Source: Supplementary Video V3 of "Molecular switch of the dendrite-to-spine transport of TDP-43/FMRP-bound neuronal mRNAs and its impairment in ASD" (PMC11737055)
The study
The authors use cultured mouse hippocampal neurons to study how the RNA-binding proteins TDP-43 and FMRP affect the movement of Rac1 mRNA in dendrites and dendritic spines, with or without DHPG, an agonist of group 1 metabotropic glutamate receptors.

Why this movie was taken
It is probably the mock-treated control for live imaging of DIV14 neurons. Red is RFP-TDP-43, green is GFP-FMRP, and white is endogenous Rac1 mRNA labelled with a Cy5 beacon; overlaps give mixed colours. Imaging is by spinning-disc confocal. Single panel; white lines are dendrite and spine boundaries drawn from DIC images, and the thin coloured line is probably a granule's track. Scale bar 3 µm. The clock is in minutes:seconds; both the first and last usable frames read 3:00, so the opening frame may be a still from the end.

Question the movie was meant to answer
How do granules carrying different combinations of Rac1 mRNA, TDP-43 and FMRP behave in the dendrite and around spines, and does their colour composition change?

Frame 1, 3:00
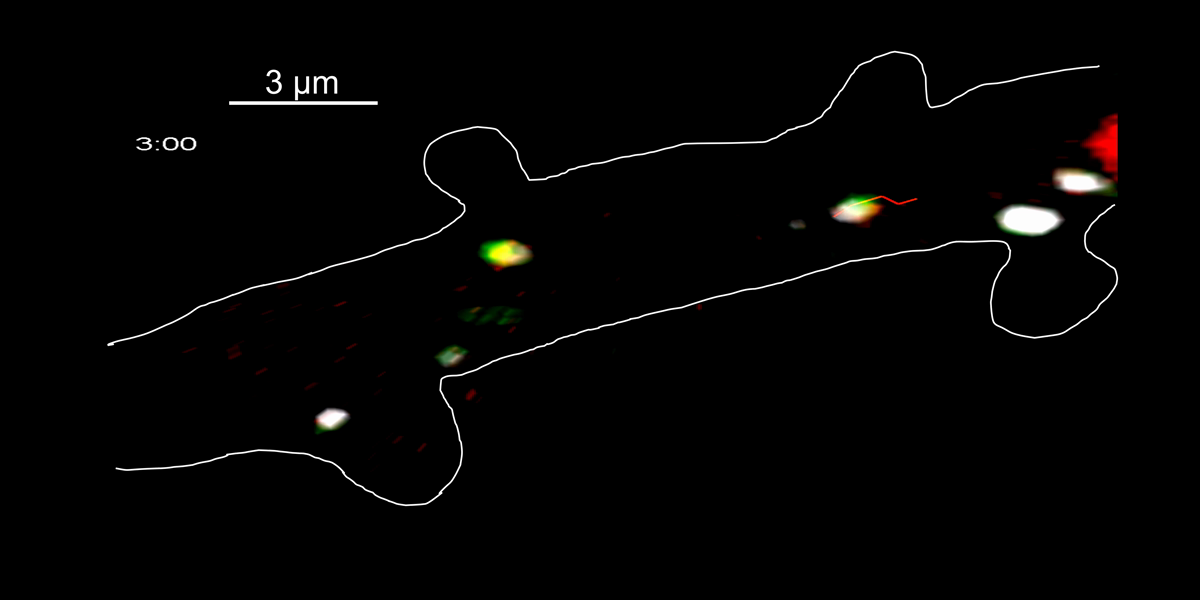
This stretch of hippocampal dendrite carries Rac1 mRNA in ribonucleoprotein granules, and the DIC-drawn outline shows a shaft with four spine-like protrusions. From other work, TDP-43 and FMRP share neuronal RNA granules [PMC7681104], and kinesin and dynein carry such granules both ways on microtubules while their mRNA is kept translationally repressed [PMC5783941]. Rac1 protein drives the actin remodelling that shapes spines, so where its mRNA stops could determine where new Rac1 is made. The experiment asks whether granules of different composition move differently and whether they gain or lose partners, probably here without mGluR stimulation.

The granules are already mixed. One near the base of an upper spine carries mainly TDP-43 and FMRP with little Rac1 signal, whereas several others are dominated by Rac1 signal, including a large one in the shaft beside a spine opening. Saturation or full three-way overlap would look alike there, so their protein content is uncertain. The tracked granule contains all three signals, slightly offset, which could mean separate subdomains or movement between channel exposures. The granule sits at one end of its drawn track, about 0.8 µm long, so it has recently travelled along the shaft from the side of the large TDP-43-rich mass at the field edge; how far it came in total cannot be read from this short line. No bright granule occupies a spine head. Since the clock reads 3:00, this may be the end state.

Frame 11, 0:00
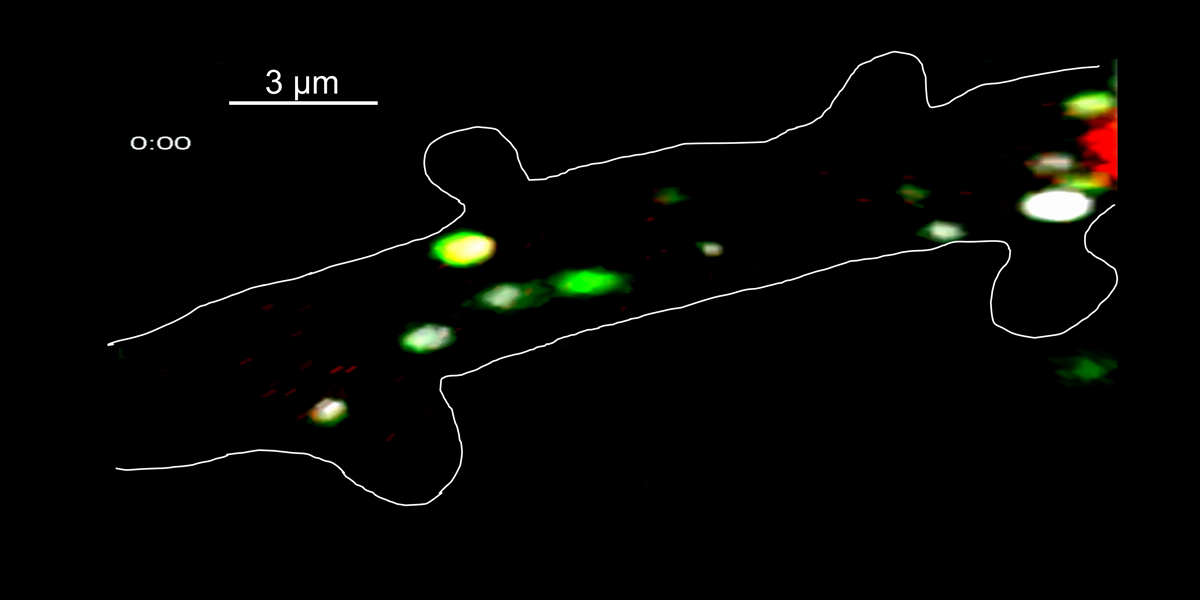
The clock now reads 0:00, so this is the real starting state and the 3:00 view was the outcome; changes between them must be read in reverse order. The dendrite begins with a more varied granule population: one granule is almost purely FMRP, its neighbours combine FMRP with Rac1 mRNA, and a TDP-43/FMRP granule sits at the mouth of an upper spine. That last granule also carries Rac1 signal toward one side, so my earlier "little Rac1" undersold it. The small granule near the left lower spine already carries Rac1, TDP-43 and FMRP.

By 3:00 only a faint, ragged FMRP patch lies where the FMRP-only granule could have ended, and the FMRP/Rac1 neighbours are fewer and fainter. They may have moved, left focus or lost FMRP; bleaching could also contribute. The large Rac1-rich granule is displaced by well under 1 µm between the two views, but two end points cannot tell tethering from journeys out and back. Nothing at 0:00 can be matched to the tracked granule: a faint FMRP-containing granule lies farther along the shaft, but position alone does not link them, so no gain of Rac1 or TDP-43 can be inferred.

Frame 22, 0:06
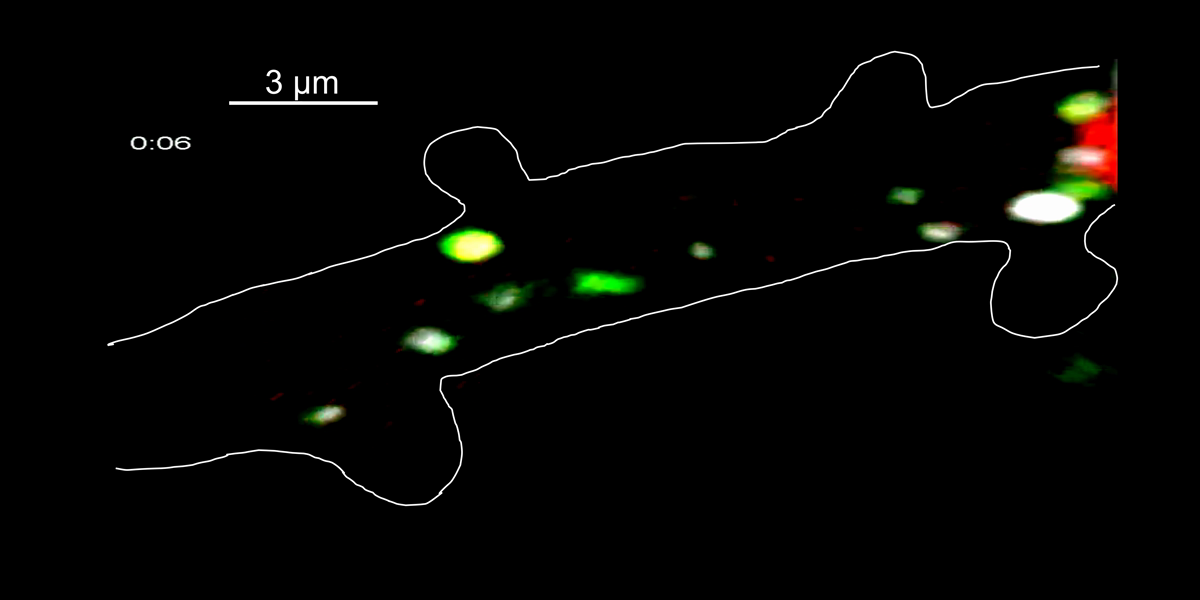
The dendrite is moving its granules independently: neighbours travel in opposite directions over the same 6 s, which rules out whole-field drift as the sole cause. The Rac1-rich granule beside the TDP-43 mass advances about 0.6 µm toward it, roughly 0.1 µm/s in two similar steps. The large Rac1-rich granule creeps about 0.25 µm the other way, still at the lower spine's mouth. The FMRP-only granule shifts about 0.3 µm along the shaft. Slow motor-driven transport would explain this, probably with opposing motors or different microtubule polarities, but such short runs could also be diffusion.

Composition is less certain. The advancing granule's added TDP-43 signal may be just overlap with the mass. One FMRP/Rac1 granule dims and a faint FMRP granule farther along the shaft disappears, while others stay bright; this argues against uniform bleaching for these losses and favours focus change or disassembly. The faint FMRP granule near the lower spine looks slightly richer in Rac1, but its signal is too weak to show recruitment.

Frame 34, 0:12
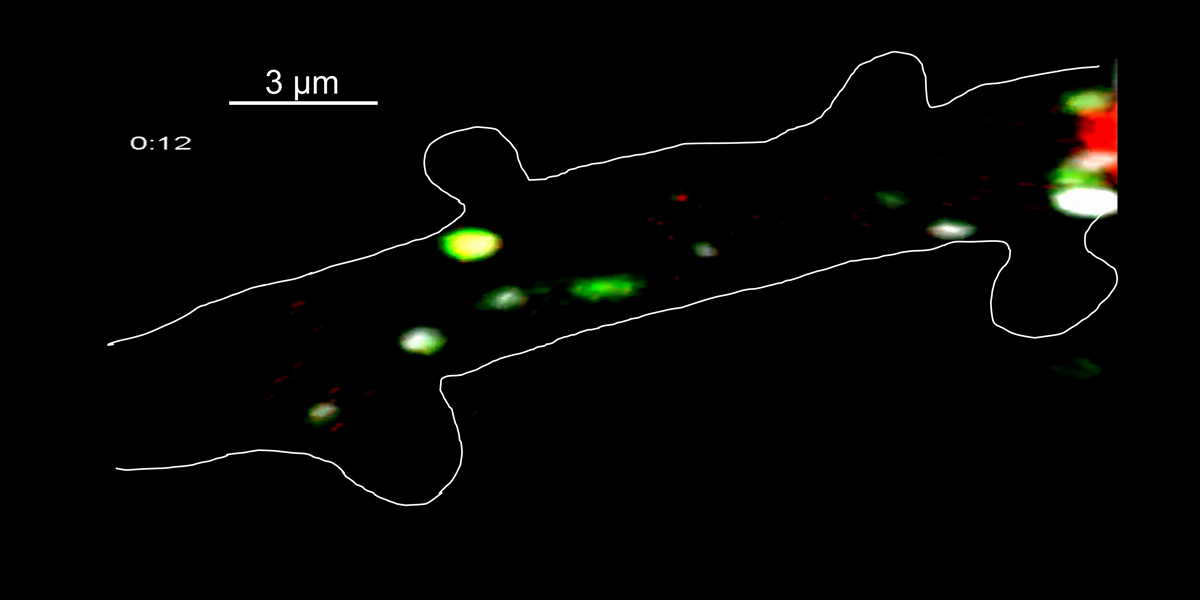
The dendrite's large Rac1-rich granule has switched from its slow creep to a directed run in the opposite direction, toward the field edge and across the mouth of the lower spine. It covers roughly 0.6 µm in the first 3 s, then at least 0.2 µm more before the edge clips it. This burst and reversal weaken my suggestion of tethering and fit microtubule motors better, probably changing which motor dominates, though a single reversal cannot identify them. The granule passes the spine rather than entering it.

FMRP signal beside it switches from the leading to the trailing side. This could be a separate granule being passed, but movement between channel exposures could also contribute, so it does not show FMRP exchange. Two smaller FMRP/Rac1 neighbours separate by about 0.25 µm each; one dims, while the other's Rac1 signal dips and recovers, more like focus change than mRNA loss and reloading. The TDP-43/FMRP granule at the upper spine stays put, consistent with local anchoring.

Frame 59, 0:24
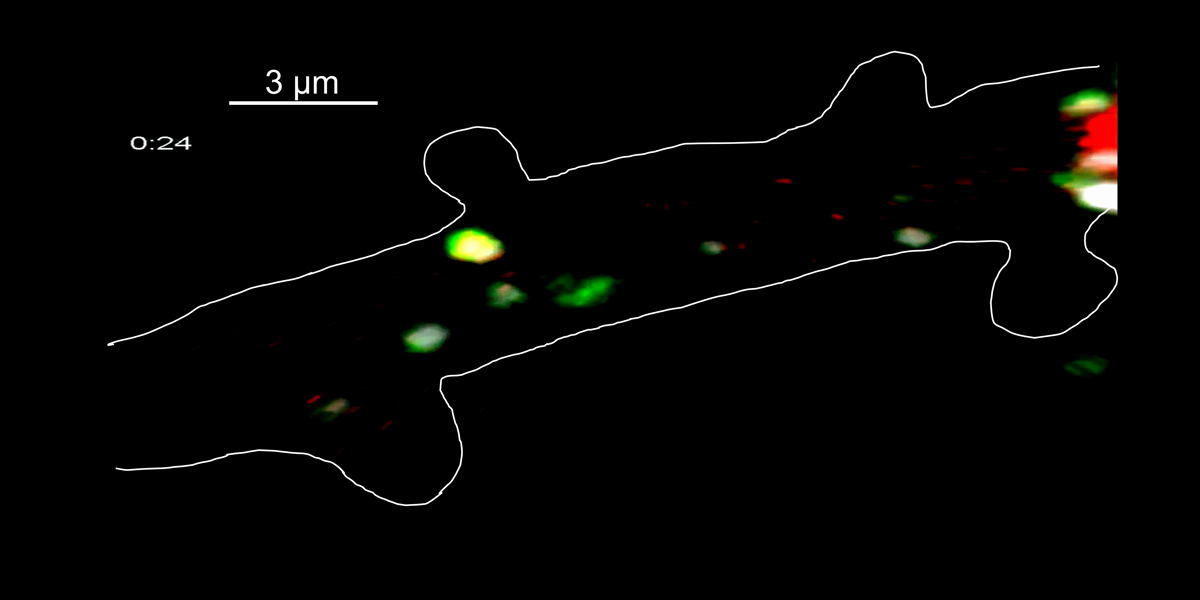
The dendrite's transport is intermittent: individual granules run and pause while others stay put. The FMRP/Rac1 granule beside the right-hand lower spine moves about 0.7 µm away from it along the shaft, mostly in the first 6 s, then almost stops. The large Rac1-rich granule continues the opposite way by roughly 0.5 µm, slowing as the field edge clips it. These paths fit brief motor engagement followed by stalling, though not proof of it. FMRP signal remains behind as the large granule advances, which favours my earlier idea of a separate neighbour.

The FMRP-only granule stays nearly still for 9 s, then its signal centre shifts by about 0.3 µm as it becomes ragged and dimmer, perhaps a loose cluster rearranging or tilting out of focus. The TDP-43/FMRP granule at the upper spine remains in place, strengthening the case for anchoring. TDP-43 signal rises in the FMRP-rich granule above the TDP-43 mass, but fluctuates; overlap with the mass could explain it, so recruitment is unproven.

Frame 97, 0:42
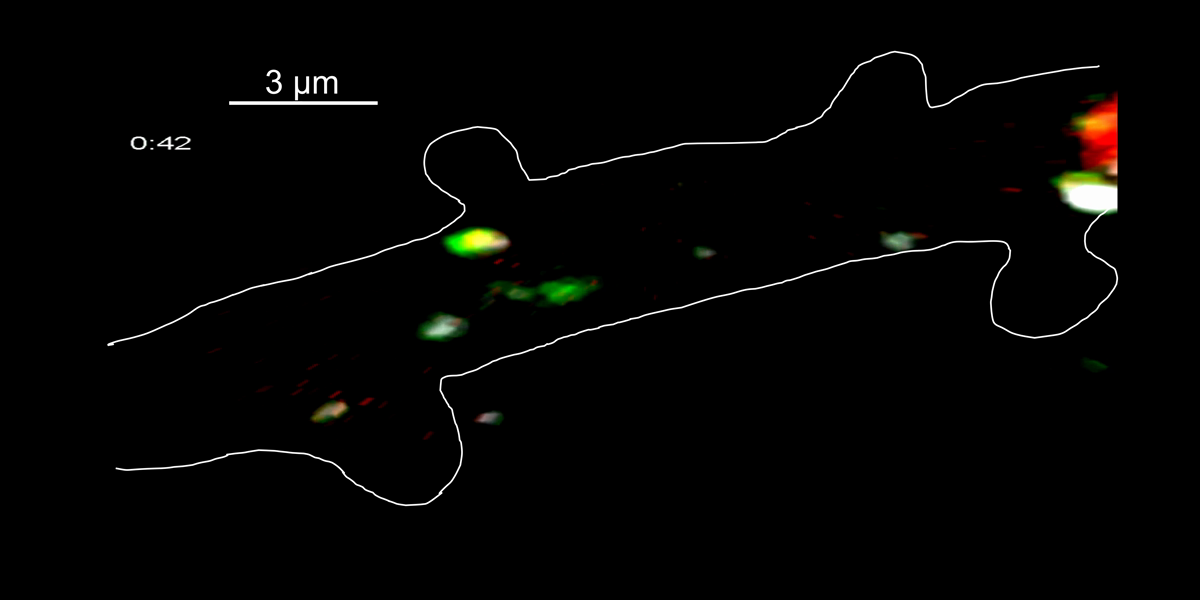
The dendrite's clearest event is an encounter between ribonucleoprotein assemblies. The FMRP-rich granule above the TDP-43 mass moves about 0.4 µm toward it in 9 s, and its signal becomes mixed and stays that way to 0:42. Docking or partial fusion could transfer TDP-43, but overlap along the light path fits equally well, so a composition change remains unproven.

Elsewhere, the FMRP-only granule and its mixed neighbour close from about 1.6 to 1 µm, with FMRP signal briefly bridging them, without merging. Two FMRP/Rac1 granules each move 0.3–0.4 µm, mostly in the first 6 s, then pause, again fitting brief motor runs. The large Rac1-rich granule has stopped its run and slips back perhaps 0.2 µm, staying beside the lower spine.

The TDP-43/FMRP granule holds position while its signals separate along its length, possibly revealing subdomains. The faint granule near the left lower spine ends richer in TDP-43 and Rac1, but fluctuates too much to show recruitment. A Rac1/TDP-43 spot appears outside the outline, perhaps in another process.

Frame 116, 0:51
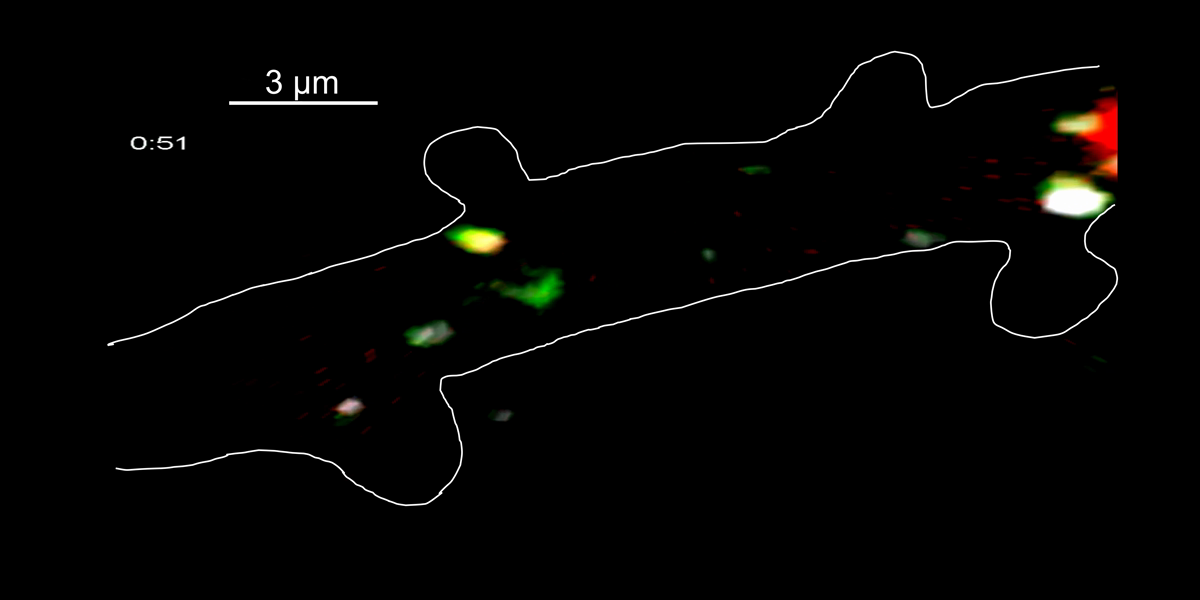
The dendrite's large Rac1-rich granule has reversed again, backing about 0.4 µm into view along the mouth of the right lower spine, with most of the movement in the last 3 s. Its FMRP-rich cap now moves with it. I earlier favoured a separate neighbour left behind, but this favours loose attachment or a subdomain of one assembly. Farther along the shaft, an FMRP/Rac1 granule first pauses, then moves roughly 0.4 µm the opposite way, back toward this spine, so drift cannot explain both. Probably competing motors are trading dominance, though diffusion could contribute.

The mixed granule, probably the one that met the TDP-43 mass, pulls away from its edge. As it clears the mass, its TDP-43 signal falls by nearly half while FMRP holds and Rac1 rises, although TDP-43 stays at least as strong as FMRP. Part of the apparent TDP-43 gain was therefore overlap; the granule still partly abuts the mass, so what remains cannot yet be assigned.

The FMRP-only granule shifts about 0.5 µm toward its fading neighbour; merging is possible but unproven. The TDP-43/FMRP granule remains at the upper spine.

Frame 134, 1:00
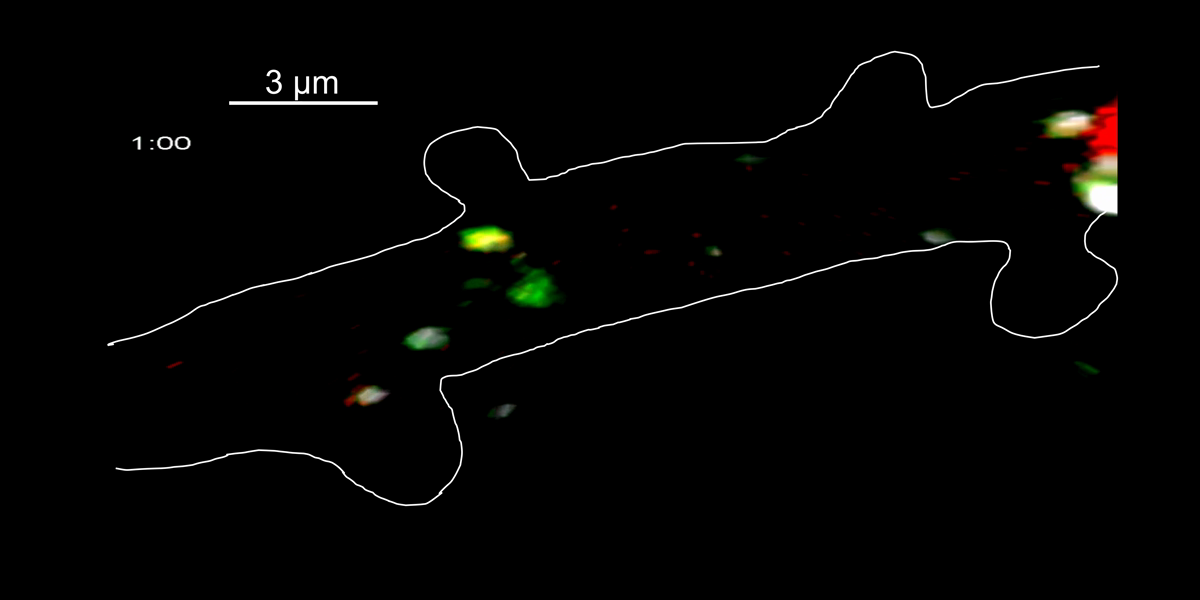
The dendrite's large Rac1-rich granule makes another fast run, reversing its last retreat. It barely moves for 3 s, then advances about 1 µm toward the field edge within the next 3 s and stalls, partly out of view. At 0.3–0.4 µm/s, this favours microtubule motors over confined diffusion. FMRP signal first lingers where the granule had been, then reappears against it by 1:00. A stretched, loosely attached FMRP domain could do this, but so could the granule moving between channel exposures, so FMRP is probably not being shed.

Beside the TDP-43 mass, the mixed granule stays within about 0.2 µm yet looks in turn TDP-43/FMRP-rich, FMRP-rich and Rac1-rich. Such rapid swings favour overlap, focus or internal rotation over partner exchange. Near the left lower spine, the small Rac1-containing granule shifts about 0.5 µm along the shaft, mostly early, without entering the spine.

The FMRP-only granule becomes more compact, with a small FMRP spot still separate, so merging is not supported. The upper-spine TDP-43/FMRP granule stays put.

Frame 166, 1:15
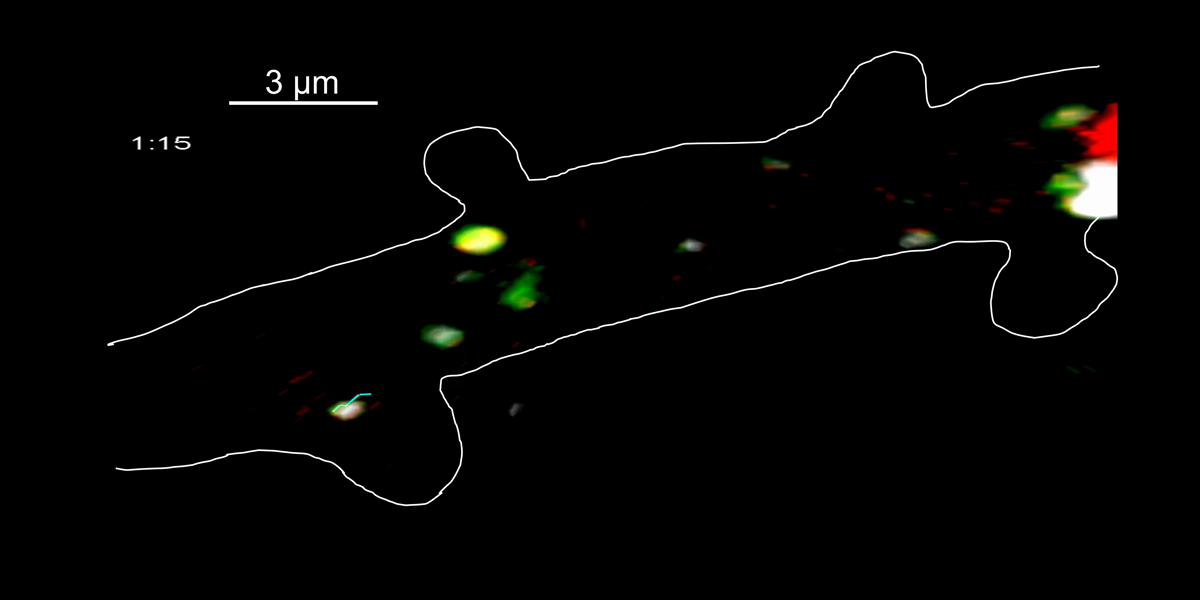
The dendrite's explicitly tracked granule is now clear: it is the small Rac1-containing one near the left lower spine, and it already carries TDP-43 signal when its track starts. It moves about 0.4 µm between 1:03 and 1:06, then slows to a halt by 1:12, passing the spine's mouth without entering. Its FMRP/Rac1 neighbour creeps 0.3 µm the other way, and two small mid-shaft granules step oppositely by about 0.35 µm between 1:06 and 1:09. Brief motor runs would explain this better than drift, though diffusion remains possible.

The large Rac1-rich granule backs up by about 0.7 µm, half of it in the first 3 s and the rest by 1:12, then slips forward again by roughly 0.4 µm. Meanwhile, from 1:09, more bright Rac1 material appears beside it at the field edge, and by 1:15 the two form one block reaching the TDP-43 mass. A second Rac1-rich granule moving in from outside the field is the simplest reading; the edge prevents distinguishing fusion from close packing.

The mixed granule, now standing clear of the mass, keeps TDP-43 and FMRP signals close to the balance it had before contact. It therefore always carried TDP-43, and the extra signal during contact was mostly overlap, not lasting transfer. The FMRP-only granule shows a small TDP-43-containing spot from 1:09, perhaps docking. The upper-spine TDP-43/FMRP granule stays put.

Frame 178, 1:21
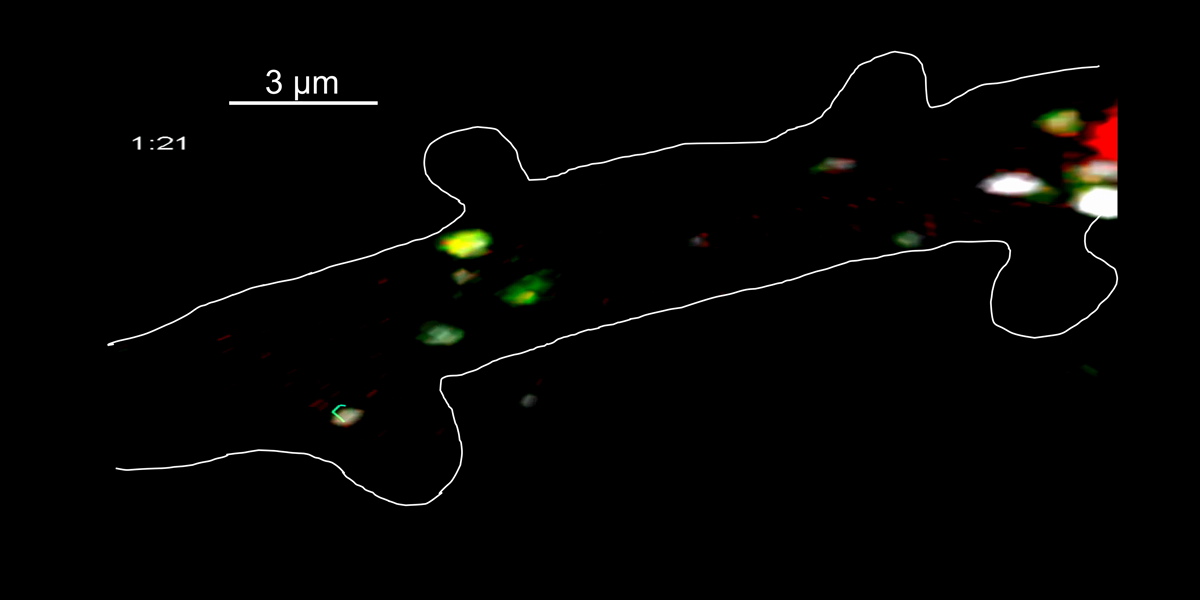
The dendrite releases a Rac1-rich granule from the cluster beside the TDP-43 mass. Little protrudes until 1:18, then within 3 s the granule stands clear, its leading edge having advanced about 1.7 µm, while another large Rac1-rich body stays at the right lower spine's neck. At nearly 0.6 µm/s, the fastest run so far, this is best explained by microtubule motors. The separation argues that the Rac1 signal joined at 1:15 was close packing or transient docking rather than lasting fusion, although the field edge hides which granule left. FMRP signal that had led now trails it, so it was either overtaken or swung around while loosely attached.

In the shaft, a small mixed granule runs the opposite way, about 1.2 µm in two similar steps, reaching the base of the right upper spine without entering. The tracked granule merely hooks back by about 0.15 µm, still carrying all three signals. The left upper spine's TDP-43/FMRP granule slips roughly 0.3 µm, so its anchoring is looser than I suggested.

